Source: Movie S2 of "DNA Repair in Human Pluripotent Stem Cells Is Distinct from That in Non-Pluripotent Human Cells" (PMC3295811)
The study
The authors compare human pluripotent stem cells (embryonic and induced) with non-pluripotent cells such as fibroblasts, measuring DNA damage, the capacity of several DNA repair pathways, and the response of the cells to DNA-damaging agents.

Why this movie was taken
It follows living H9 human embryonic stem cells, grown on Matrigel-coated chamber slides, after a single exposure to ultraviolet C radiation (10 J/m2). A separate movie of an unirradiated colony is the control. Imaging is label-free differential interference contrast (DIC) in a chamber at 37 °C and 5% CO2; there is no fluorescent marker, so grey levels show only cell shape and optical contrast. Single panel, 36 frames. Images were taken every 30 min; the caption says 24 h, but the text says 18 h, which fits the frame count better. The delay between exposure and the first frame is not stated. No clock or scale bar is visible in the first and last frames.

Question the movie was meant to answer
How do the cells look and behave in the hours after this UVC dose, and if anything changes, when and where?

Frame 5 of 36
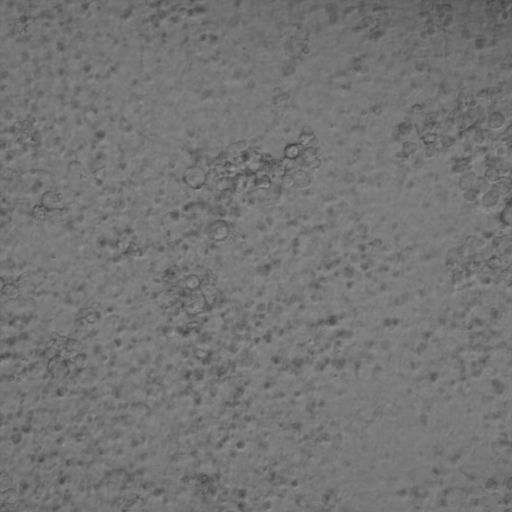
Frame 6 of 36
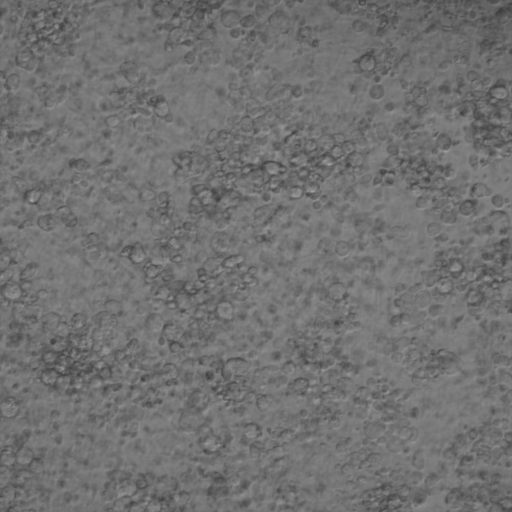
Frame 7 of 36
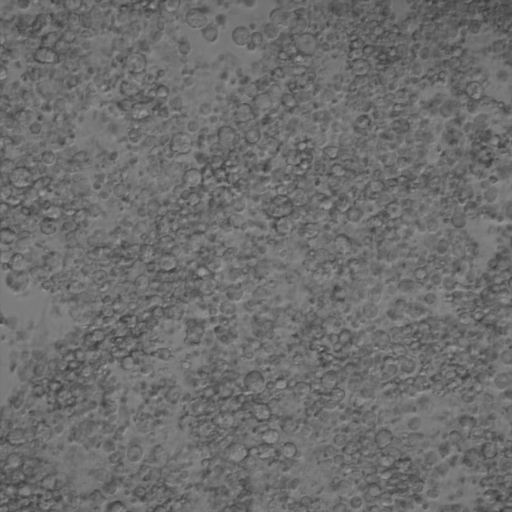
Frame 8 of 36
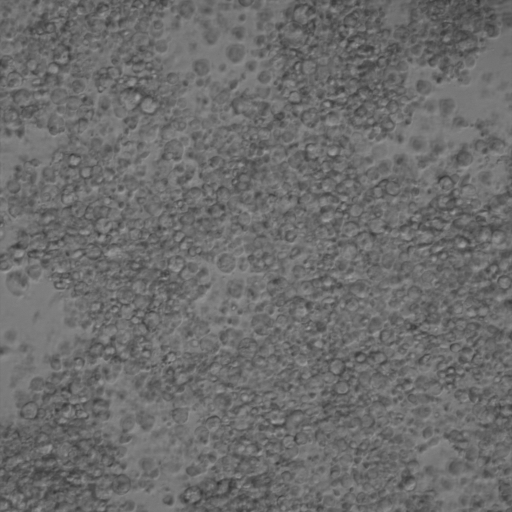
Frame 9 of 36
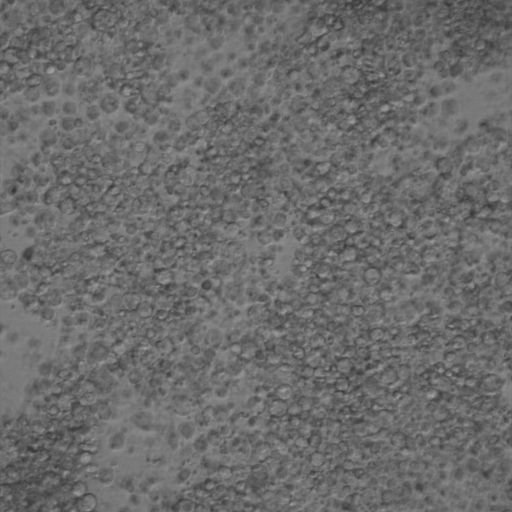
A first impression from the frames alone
A largely flat sheet becomes a field of rounded cells within about 1.5 h. Seen: frame 5 still has wide areas of faint flat relief. By frame 7 rounded bodies and spheres crowd almost the whole field, and by frame 8 they are heaped. Established: human pluripotent cells are primed for apoptosis, mostly in S phase, and bleb through ROCK and myosin when they lose E-cadherin contact. Inference: cells dying independently should round up over a broad spread of times. Such a compressed collapse hints at a collective step, such as junction loss passing from cell to cell once enough neighbours detach. A rise in the focal plane exaggerates the speed, and the delay since UVC is unknown, so the synchrony is a lead and not a measurement.

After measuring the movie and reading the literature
Irradiated stem-cell sheet breaks into rounded cells
In one movie of ultraviolet-irradiated human embryonic stem cells, rounded cells that were already present and increasing crowded the whole field over about 1.5 hours; focus drift may exaggerate this speed, and the movie gives no specific sign that the change passes from cell to cell.

Not testable here: whether rounding passes between neighbours. That needs per-cell timing, and during the collapse block matching does no better than for unrelated frames, though it succeeds in 98% of blocks at the end. Focal height also has no independent readout. There is one irradiated movie.

What is seen is a real, widespread change. Human embryonic stem cells given 10 J/m2 UVC go from a faint sheet under blurred bodies at frame 5 to crowded spheres at frame 7 and heaps at frame 8. Of 61 blocks with a clear rise in coarse contrast, 54 pass half-way at frames 6-7. Detected small bodies rise from 702 to 1287 over frames 5-8. The control has 211-466 in sampled frames.

Two qualifications matter. The sheet was not intact: bodies had already risen from 322 to 702 before the step. And focus was lost over frames 1-4 and then improved. When frame 8 is blurred to the fine detail of frame 5, coarse contrast stays near 0.86, while frame 5 shows 0.63. Focus therefore explains some of the step, roughly two fifths on this crude model, and most is not focus. The coarse plateau at frames 2-5 also speaks against purely gradual rounding.

The collective step is not supported. Newly textured ground lies near older ground at 4->5 and, for two of three thresholds, at 5->6, but not beyond 16 px at 6->7, and quiet late frames with an added gain give similar ratios. Two or three early values exceed the quiet range, so a weak local effect is not excluded. Clustering matches ordinary texture and there is no planar front. One dose starts every cell's clock together, so compressed timing needs no communication (inference).

The source paper reports the main event. Figure 7A shows 0 and 3.5 h, apparently frames 1 and 8, and the text dates increasing detachment from 3.5 h. At 3 h, attached cells are about 74% live while floating cells have essentially all caspase 3 cleaved. ROCK inhibitor did not reduce floating numbers at 22 h, though onset was not tested. Fast detachment and apoptosis of pluripotent cells is known after gamma rays, FAK inhibition and roscovitine. H9 cells killed by injected DNA showed no lethal bystander effect. Apoptosis that induces apoptosis is known in fly discs and mouse hair follicles.

Verdict: a real and already reported collapse, probably accelerating between frames 5 and 8, with speed partly exaggerated by focus. What remains new is a finer time course from one movie; cause and coupling are untested.

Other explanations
(1) Collective, neighbour-to-neighbour junction loss: about 8%. Needs per-cell timing, an adhesion reporter and half-field irradiation; none can be run here. For: narrow half-rise (54 of 61 blocks); newly textured ground is near older at 4->5 (hazard ratio 1.97-7.47 beyond 16 px, thresholds 6 and 5) and 5->6 (2.06 and 2.23 at thresholds 6 and 7; 1.13, p 0.095, at threshold 5). Against: 0.93-1.02 at 6->7 beyond 16 px, when most of the field converts. The nearest pixels (4 px margin) stay positive at 6->7 (1.20, 1.76) and 7->8 (1.43), as smoothing would give. Quiet-period comparisons with no collapse and an added 15% gain give 1.32-1.95 at 16 px and 3.1-3.9 at 4 px, so the test is not specific; only the 4->5 threshold-5 value (7.47) and two 5->6 values exceed that range. Onset clustering (Moran 0.23-0.35, null within about +/-0.09) is real but matches ordinary texture (0.24-0.50); plane R2 0.01-0.03.
(2) Mainly a focus change with slow rounding throughout: about 13%. For: fine detail follows focus. Against: matched blur leaves coarse 0.86 against 0.63 seen, plateau at frames 2-5, bare patches.
(3) Pure artefact: about 1%.
(4) Cells drifting in and settling: about 3%; not excluded because cells cannot be tracked.

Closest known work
Nearest: PMC3295811 (source, opened): same collapse, detachment and caspase 3; left as new only a finer time course between 0 and 3.5 h, from one movie.
PMC2955528 (opened): human iPS cells after 1 Gy gamma; cleaved caspase 3 from 4 h, detachment by 24 h; different damage.
PMC4983079 (opened): hESC detachment and caspase-dependent anoikis after FAK inhibition, blebbing also in groups of cells; no DNA damage.
PMC6712821 (opened): H9 cells detach and balloon after roscovitine, caspase-9 cleaved at 4 h; chemical trigger.
PMC3219675 (opened): H9 hESC p53-dependent apoptosis; no lethal bystander effect beside oligo-injected cells; different trigger.
PMC3779319 (opened): apoptosis-induced apoptosis through TNF in fly discs and mouse hair follicle; the proposed kind of event, other tissues.
PMC11241724 (opened): UV-irradiated DLD-1 monolayer time-lapse; other cells.
Passages were read, not whole papers. No report of collective timing in UVC-treated hESC colonies was found in 9 searches, which is not proof of absence.

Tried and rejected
Front test: positive at 4->5 and at 5->6 for two of three thresholds, absent beyond 16 px at 6->7, and positive in quiet frames, so not specific. Moran clustering: above a shuffled null but not above ordinary texture. Planar front: R2 0.01-0.03. Per-cell onset by block matching: not possible at 30 min sampling. Stage jump as cause: rejected. Fine texture as a rounding clock: rejected, it follows focus. My first-draft reading, that the change was mainly gradual and only looked sudden through focus, was weakened by the matched-blur and block tests and is now a rival.

